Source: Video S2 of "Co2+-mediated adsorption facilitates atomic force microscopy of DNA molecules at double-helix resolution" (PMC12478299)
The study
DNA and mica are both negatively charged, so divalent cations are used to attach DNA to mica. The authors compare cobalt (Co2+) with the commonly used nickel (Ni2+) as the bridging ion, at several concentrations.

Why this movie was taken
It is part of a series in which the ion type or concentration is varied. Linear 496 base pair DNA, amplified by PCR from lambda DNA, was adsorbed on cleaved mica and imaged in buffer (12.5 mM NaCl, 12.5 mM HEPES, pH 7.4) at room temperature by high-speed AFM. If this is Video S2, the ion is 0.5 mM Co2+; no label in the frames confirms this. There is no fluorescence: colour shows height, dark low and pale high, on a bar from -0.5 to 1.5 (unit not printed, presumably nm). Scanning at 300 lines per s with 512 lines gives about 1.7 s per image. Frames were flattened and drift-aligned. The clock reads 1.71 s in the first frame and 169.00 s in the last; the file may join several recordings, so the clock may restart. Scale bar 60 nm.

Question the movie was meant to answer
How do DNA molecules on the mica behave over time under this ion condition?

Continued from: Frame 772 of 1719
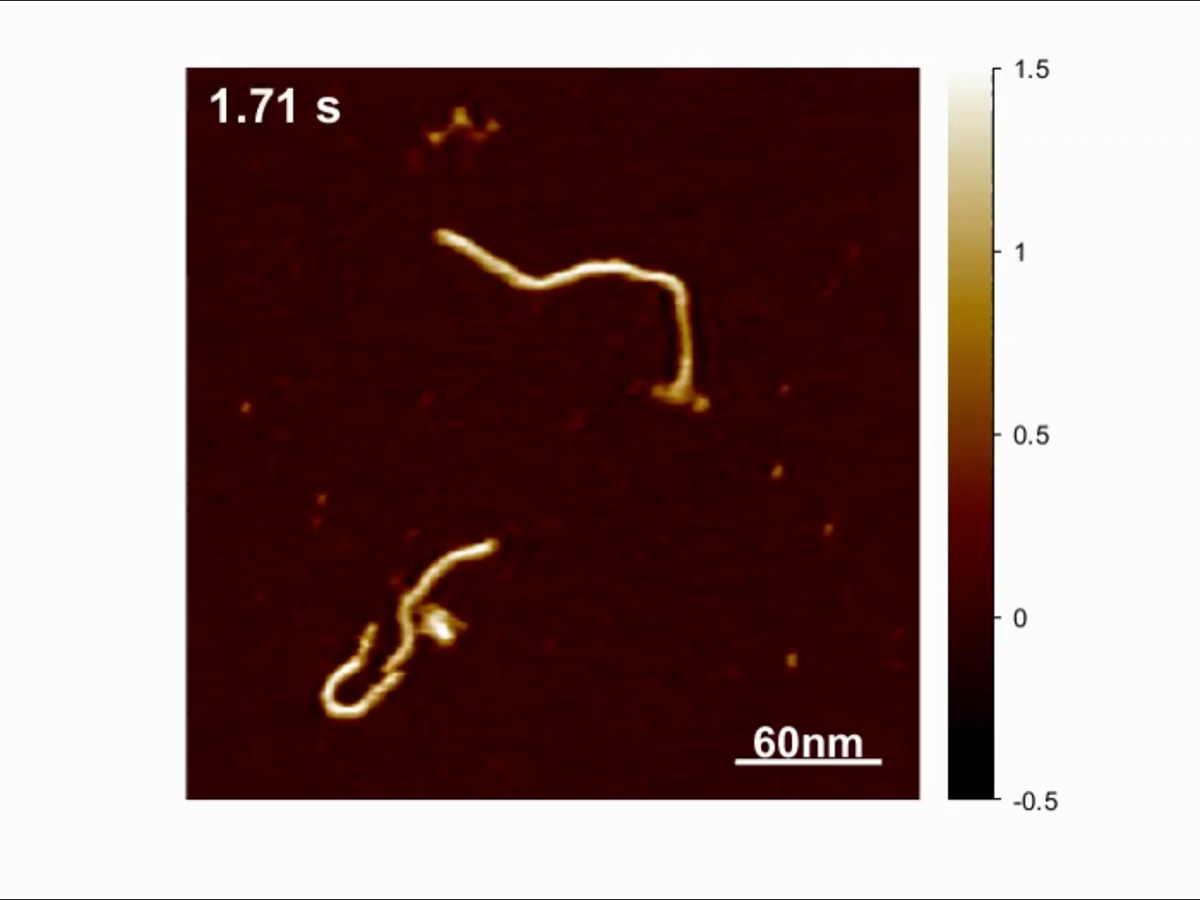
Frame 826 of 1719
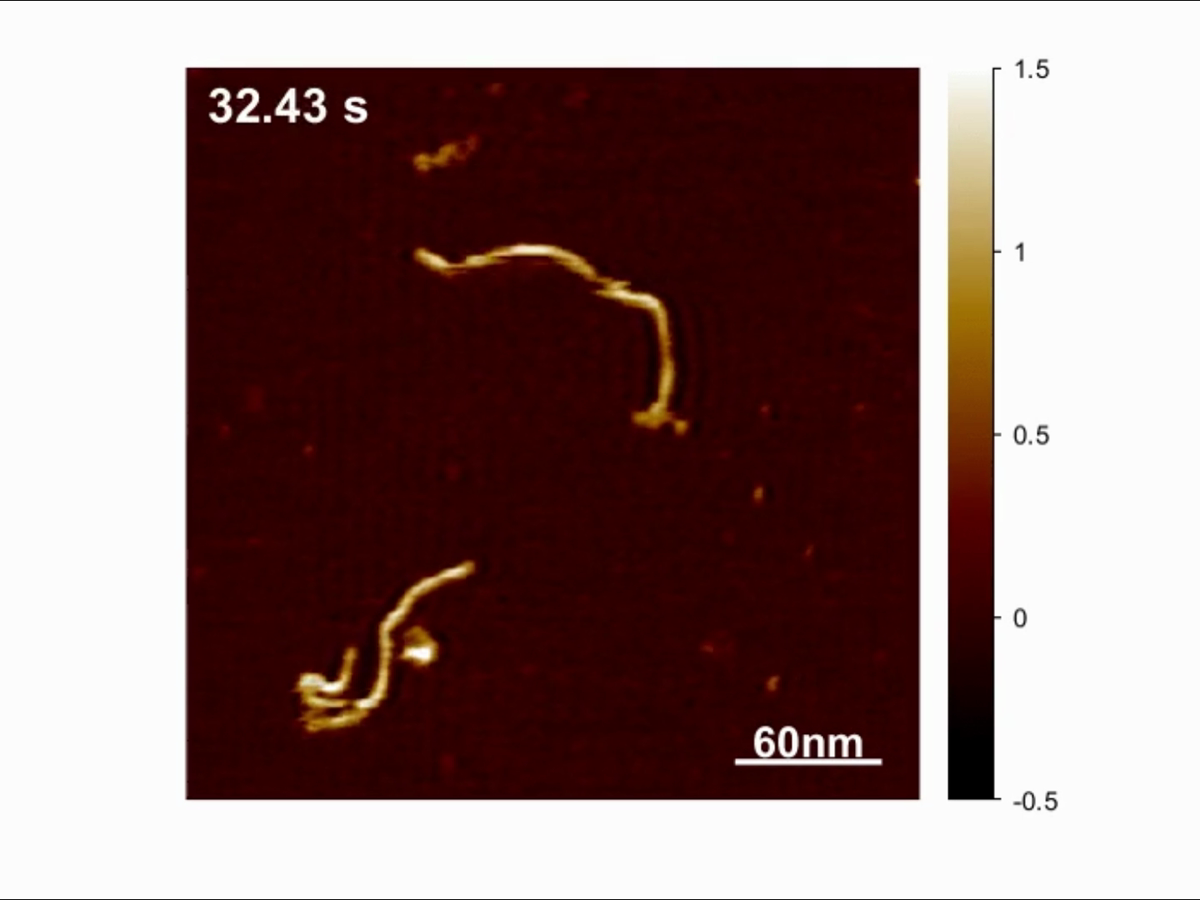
The DNA stays held at a few places while the duplex between them changes course. In the upper molecule, both ends and the near-right-angle corner follow only the roughly 12 nm drift shared with the particles, but the middle appears twice at 12 s, returns as one low-lying strand at 17 s and arches outward from 22 s. The double image is best read as one segment caught before and after a jump, since strand separation would hardly close so cleanly. By 32 s its dip lies about 25 nm nearer the free end, perhaps as bridges break on one side and form on the other.

The ragged foot persists, switching between a bar and a small ring, so that end is probably confined or attached to surface material rather than freely mobile as first suggested.

The lower hairpin's jagged side is continuous by 22 s, favouring mobility over a cut. At 32 s its bend splits into prongs while the upper stem holds: this strained turn is probably releasing and shifting during the scan.

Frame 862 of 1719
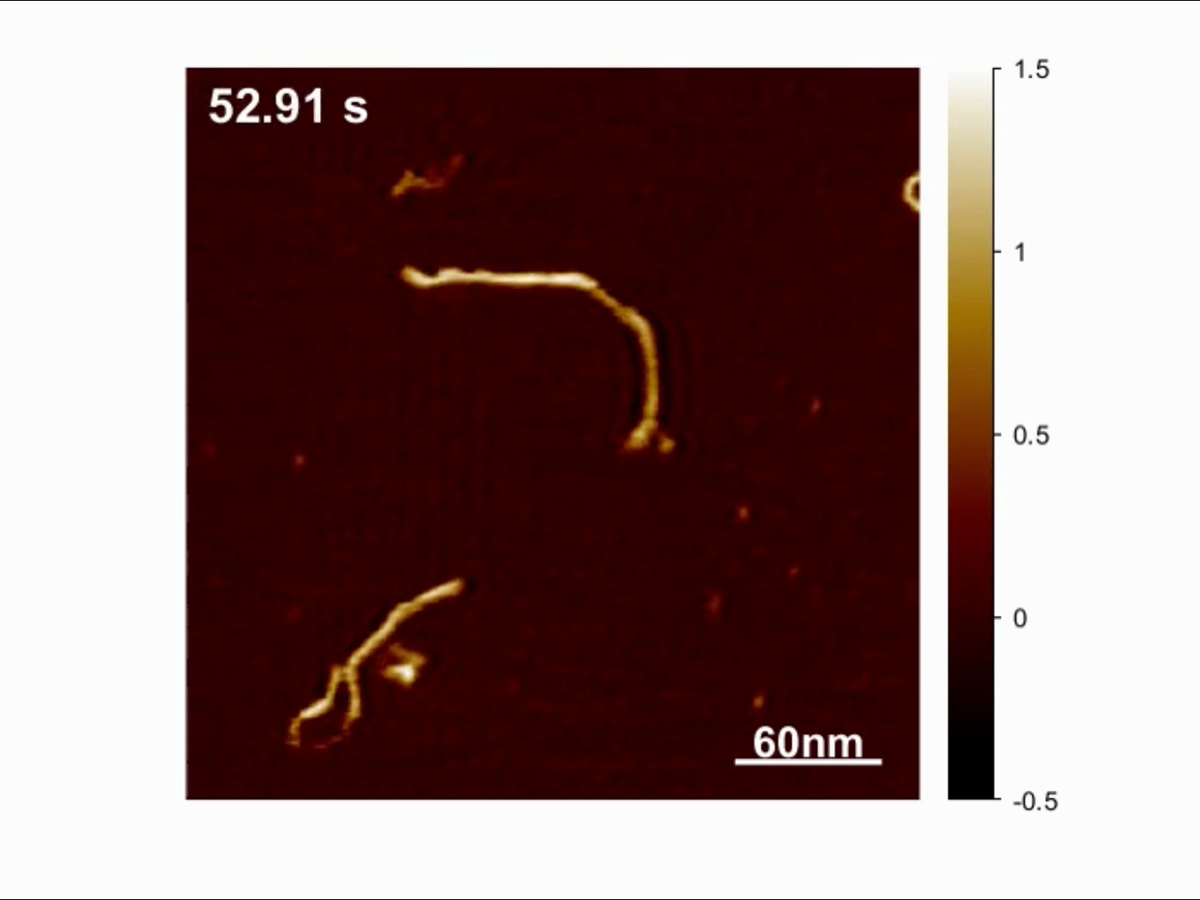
The DNA redistributes its bends while staying adsorbed. The upper molecule's stretch beside its near-right-angle corner is jagged until 39 s, then settles by 43 s into a smooth curve. By 53 s a nearly straight run of about 70 nm leads into two shallower bends, while its ends follow only the shared drift of roughly 10 nm. The corner I treated as held was therefore not a lasting anchor; releasing bridges there probably let the stiff duplex spread its bending over a longer contour.

The lower hairpin's pronged turn is a single smooth curve again at 36–43 s, confirming mobility rather than damage. Its stem then loosens: the tip swings away and frays at 46 s and returns at 49 s as the turn breaks up. By 53 s the stem has straightened and moved about 9 nm to meet the nearly stationary free arm, closing a loop whose far side is faint and probably still moving. A crossing or ion-assisted contact could join them; one frame cannot say. The tall body stays behind, so it does not tether the stem firmly.

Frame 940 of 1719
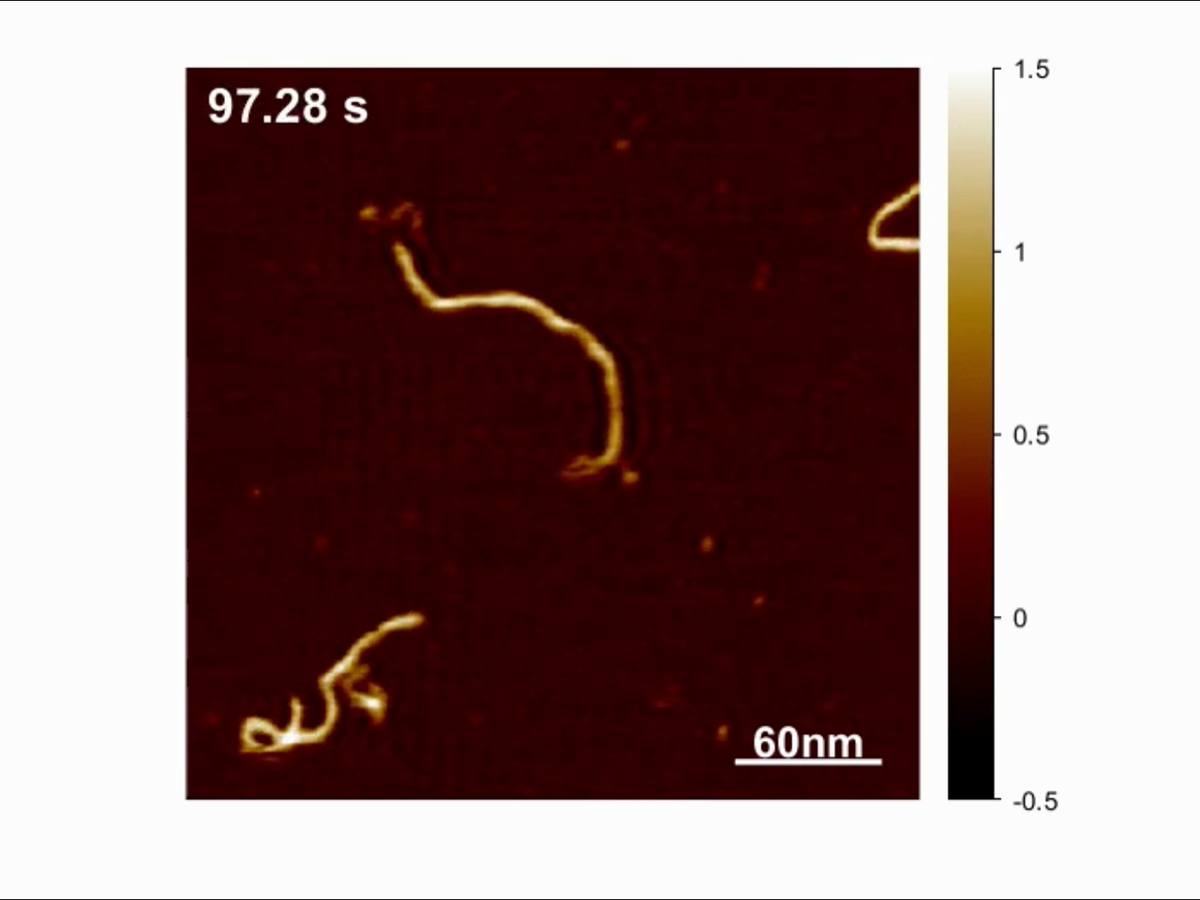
The DNA keeps swapping surface contacts while remaining adsorbed. In the upper molecule, the straight run sags into a shallow wave by 60 s and then changes little until 90 s. By 97 s its outer 25 nm has pivoted about 25 nm, beyond the roughly 20 nm shared drift, toward a low surface deposit. That end, steady until now, probably lost its bridges and was caught again. The rest keeps its course. The opposite end's foot lengthens sideways, so part of it is probably the flexing DNA end; the dot beside it only drifts and looks like separate debris.

In the lower molecule, the loop seen at 53 s comes apart: by 75 s the turn is an open hook with a distinct free arm. By 97 s the arm meets the base, closing a ring about 15 nm across. The first contact was therefore reversible; the new one may be a crossing or an ion-assisted touch. The stem's tip stays put throughout.

A third molecule, drifting into view, sharpens its rounded bend into a V by 90 s.

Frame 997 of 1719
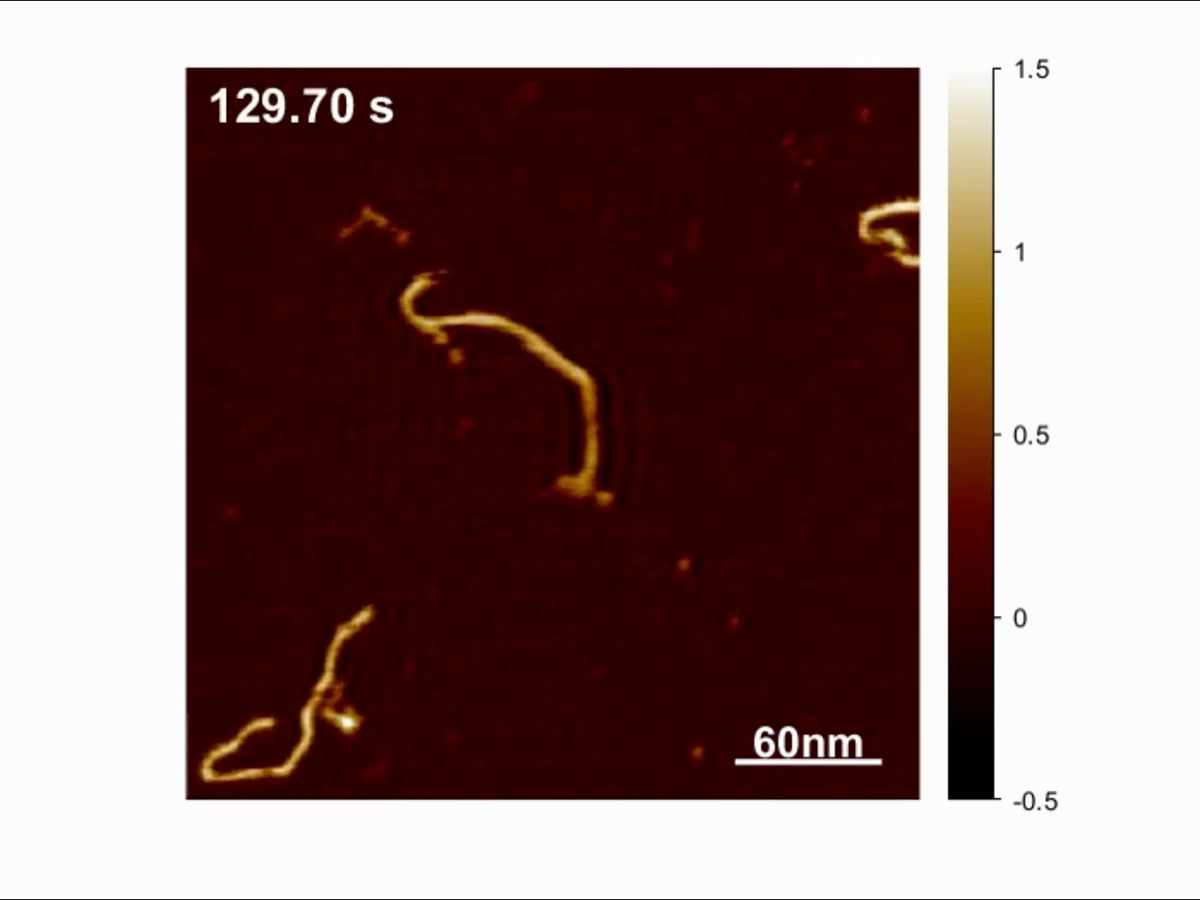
The DNA stays adsorbed, but more of its end contacts prove temporary. The upper molecule's outer end frays at 102 s and by 107 s has curled into a hook about 20 nm across, away from the deposit, so its capture there was brief. The hook then lasts to 130 s with only its tip unsteady; ion bridges probably hold this costly bend. A small body is first caught as a streak below the arch at 99 s and then touches and leaves it repeatedly: it hangs from the arch like a side branch at 101 s, lies detached at 111–113 s, is attached again from 114 s and by 130 s sits near the hook's base. The mobile body could be a short DNA fragment or an impurity, and its contacts with the duplex are as short-lived as the duplex's own with mica.

The lower molecule's ring breaks up at 102 s, and its arm then alternates between blurred and visible. The stem's tip, steady until 121 s, frays at 123–125 s and settles about 15 nm from its drift-corrected place. By 130 s one open hook of roughly 140 nm shows that the duplex remained intact, so the ring was a reversible contact.

The third molecule's V collapses at 118–121 s, then reappears as a changing loop.

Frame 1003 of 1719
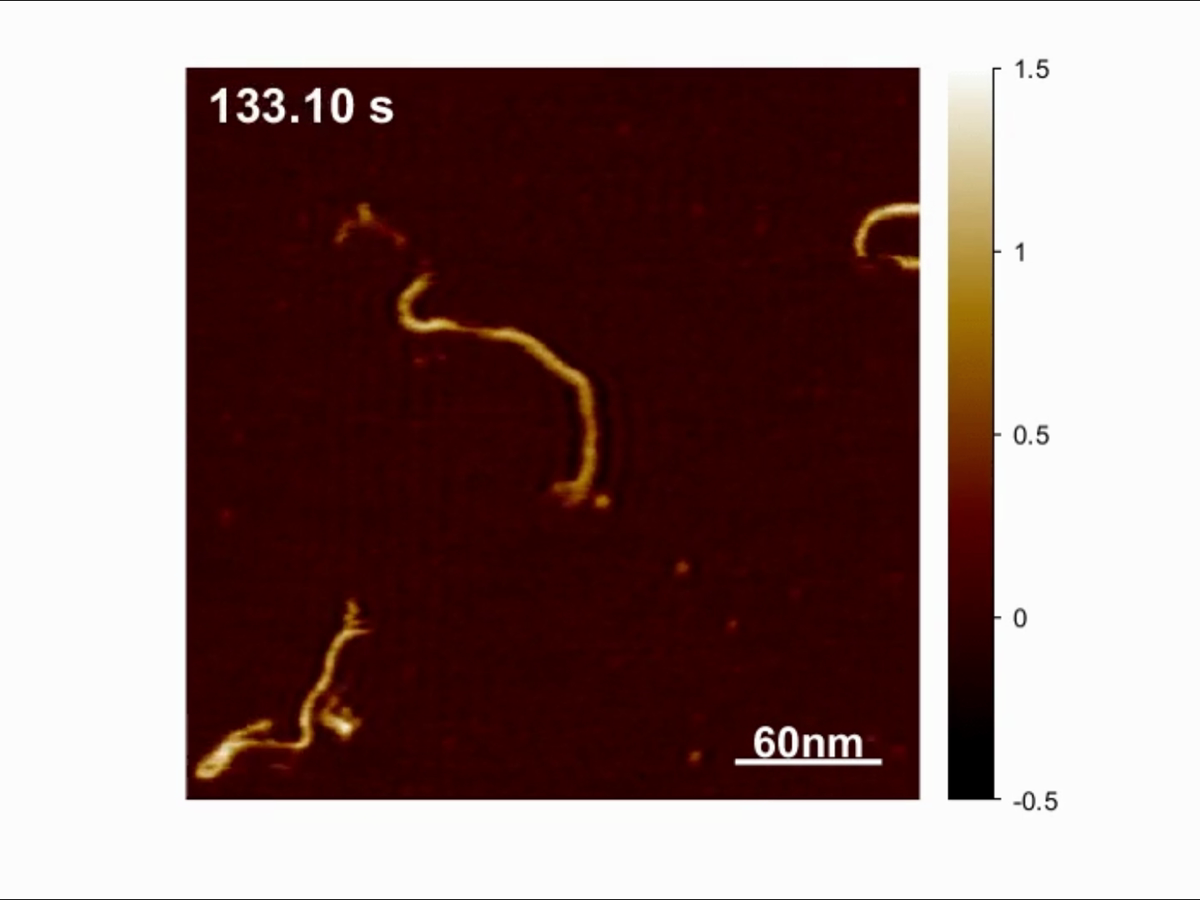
The lower molecule's open hook collapses within two scans as its base swings roughly 10 nm toward the nearly stationary free arm. By 131 s only a small eye remains at the turn, and by 133 s the two duplex stretches merge into a thick, tall end. Base and corner bridges probably broke and re-formed, while divalent ions may reduce repulsion between the backbones. A smooth turn this tight should cost over 10 kT, so strands crossing or stacking, or movement during the scan, is likelier than a stable parallel hairpin. The stem's tip frays again, so its new hold was brief.

The upper molecule keeps its hook, although the tip shifts, while the arch beside it flattens by a few nanometres and leaves a thin, low stretch, probably still moving. The particle at the hook's base is reduced to faint traces at 133 s, arguing against firm attachment. The third molecule's loop opens to a U, then its lower side breaks up.

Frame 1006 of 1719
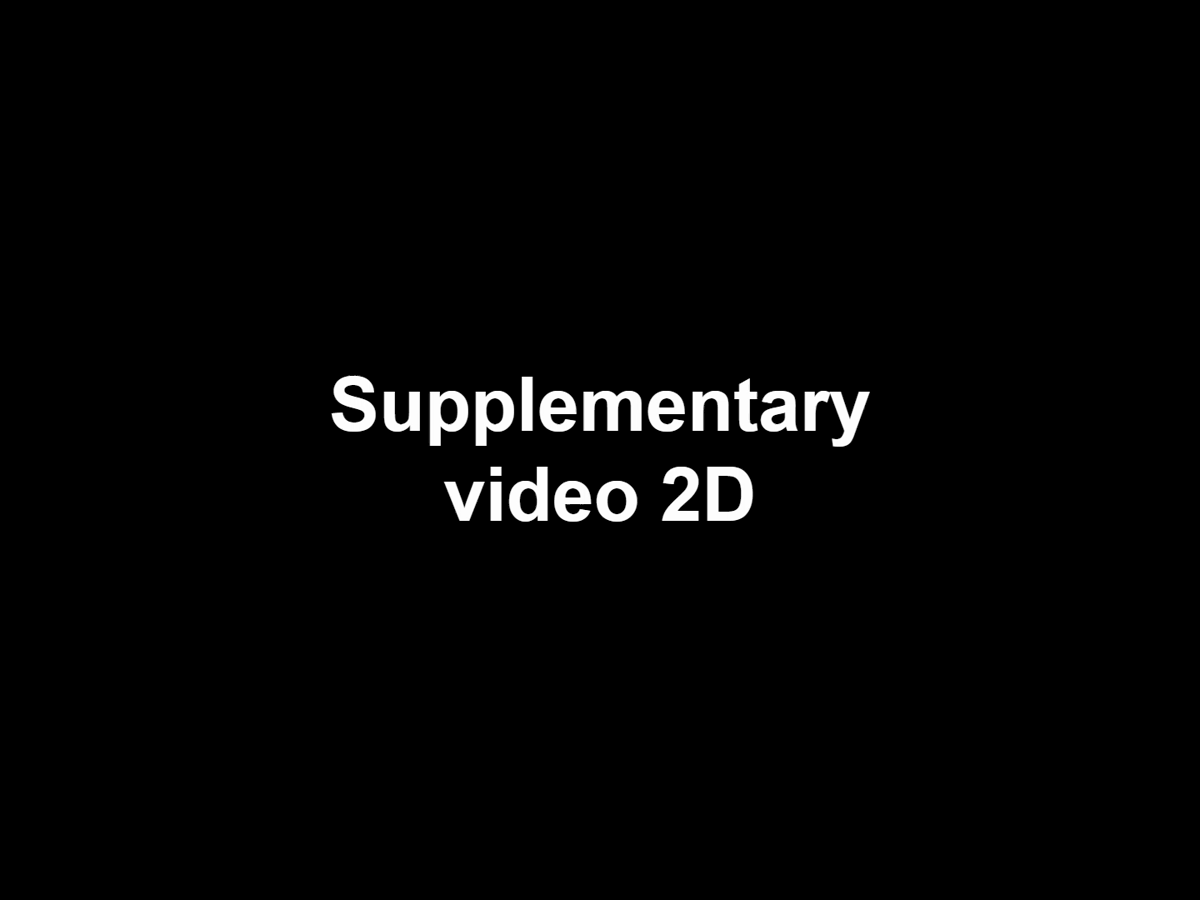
No DNA behaviour can be read here: the recording stops at about 133 s, and a title card for video 2D replaces it, so the molecules have not detached. The lower molecule's fate stays open, because its turn had collapsed into a thick end only in the last scans and earlier contacts between its arms had reopened.

Video 2C repeats the earlier recording's pattern in different molecules: duplexes stay adsorbed while ends, bends and short stretches release and rebind. That makes many weak, renewable ion bridges a more general explanation, although repeated tip contact could contribute in both. Contacts also differ in lifetime: the upper molecule's foot end stayed near one place throughout, whereas its corner and opposite end gave way. The card names neither ion nor concentration, so 2D is probably another field under the same condition, but that remains an inference.

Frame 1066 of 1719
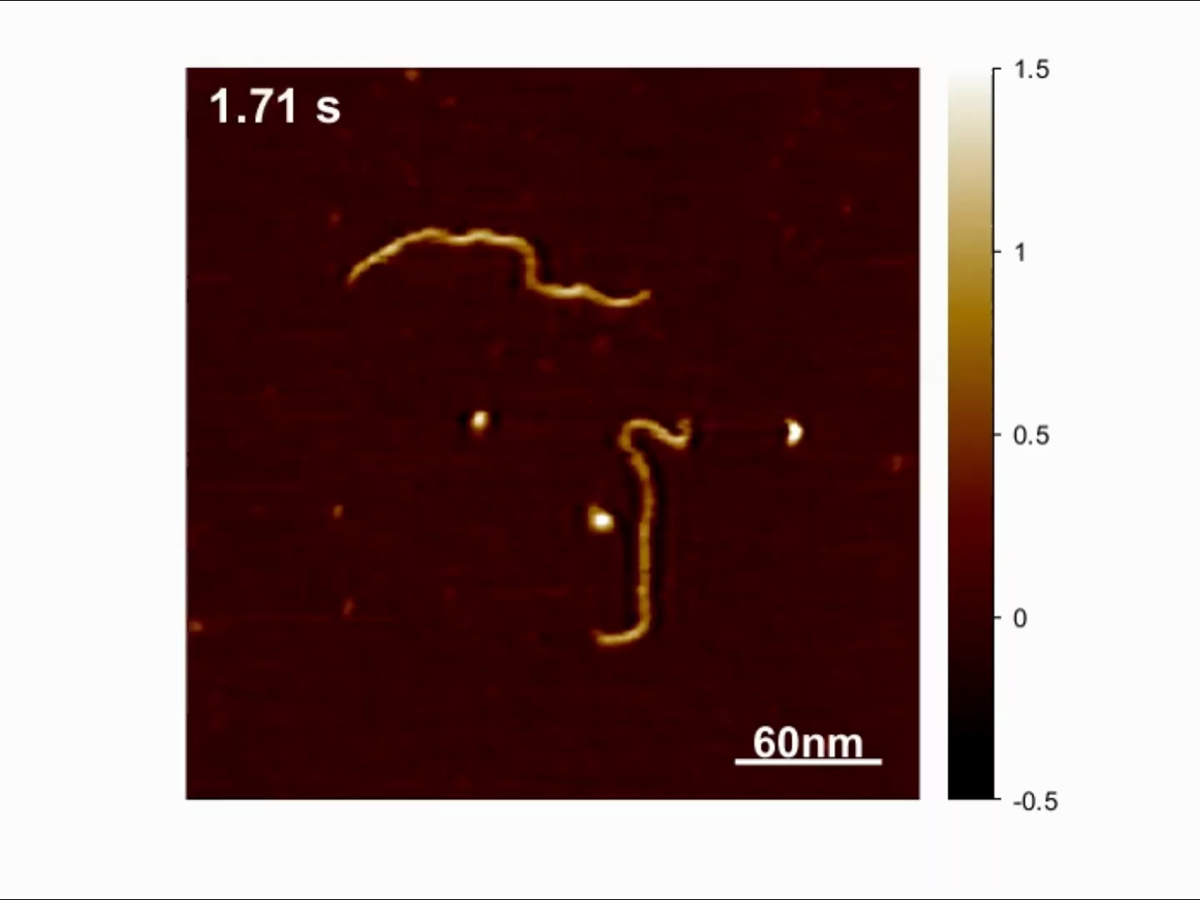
The DNA in video 2D starts out well held: the clock restarts at 1.71 s, and both complete molecules appear as nearly continuous duplexes. The upper one runs roughly 150 nm through shallow waves and a sharp double bend, and the lower one roughly 140 nm. Both are again somewhat short of 169 nm, as expected if small bends are smoothed out or ends are missed.

The lower molecule combines a stem straight for about 50 nm, close to the persistence length, with a tight turn at its upper end. That turn should cost several kT, so ion bridges probably help hold it. Its short arm ends in a ragged, upturned tip, probably the loosest part, whereas the opposite end looks sharp. The tall body beside the stem is visibly separate.

Neither shape clearly continues from 2C, although the layout is similar, so I treat these as new molecules. One image shows adsorption, not how long contacts last.

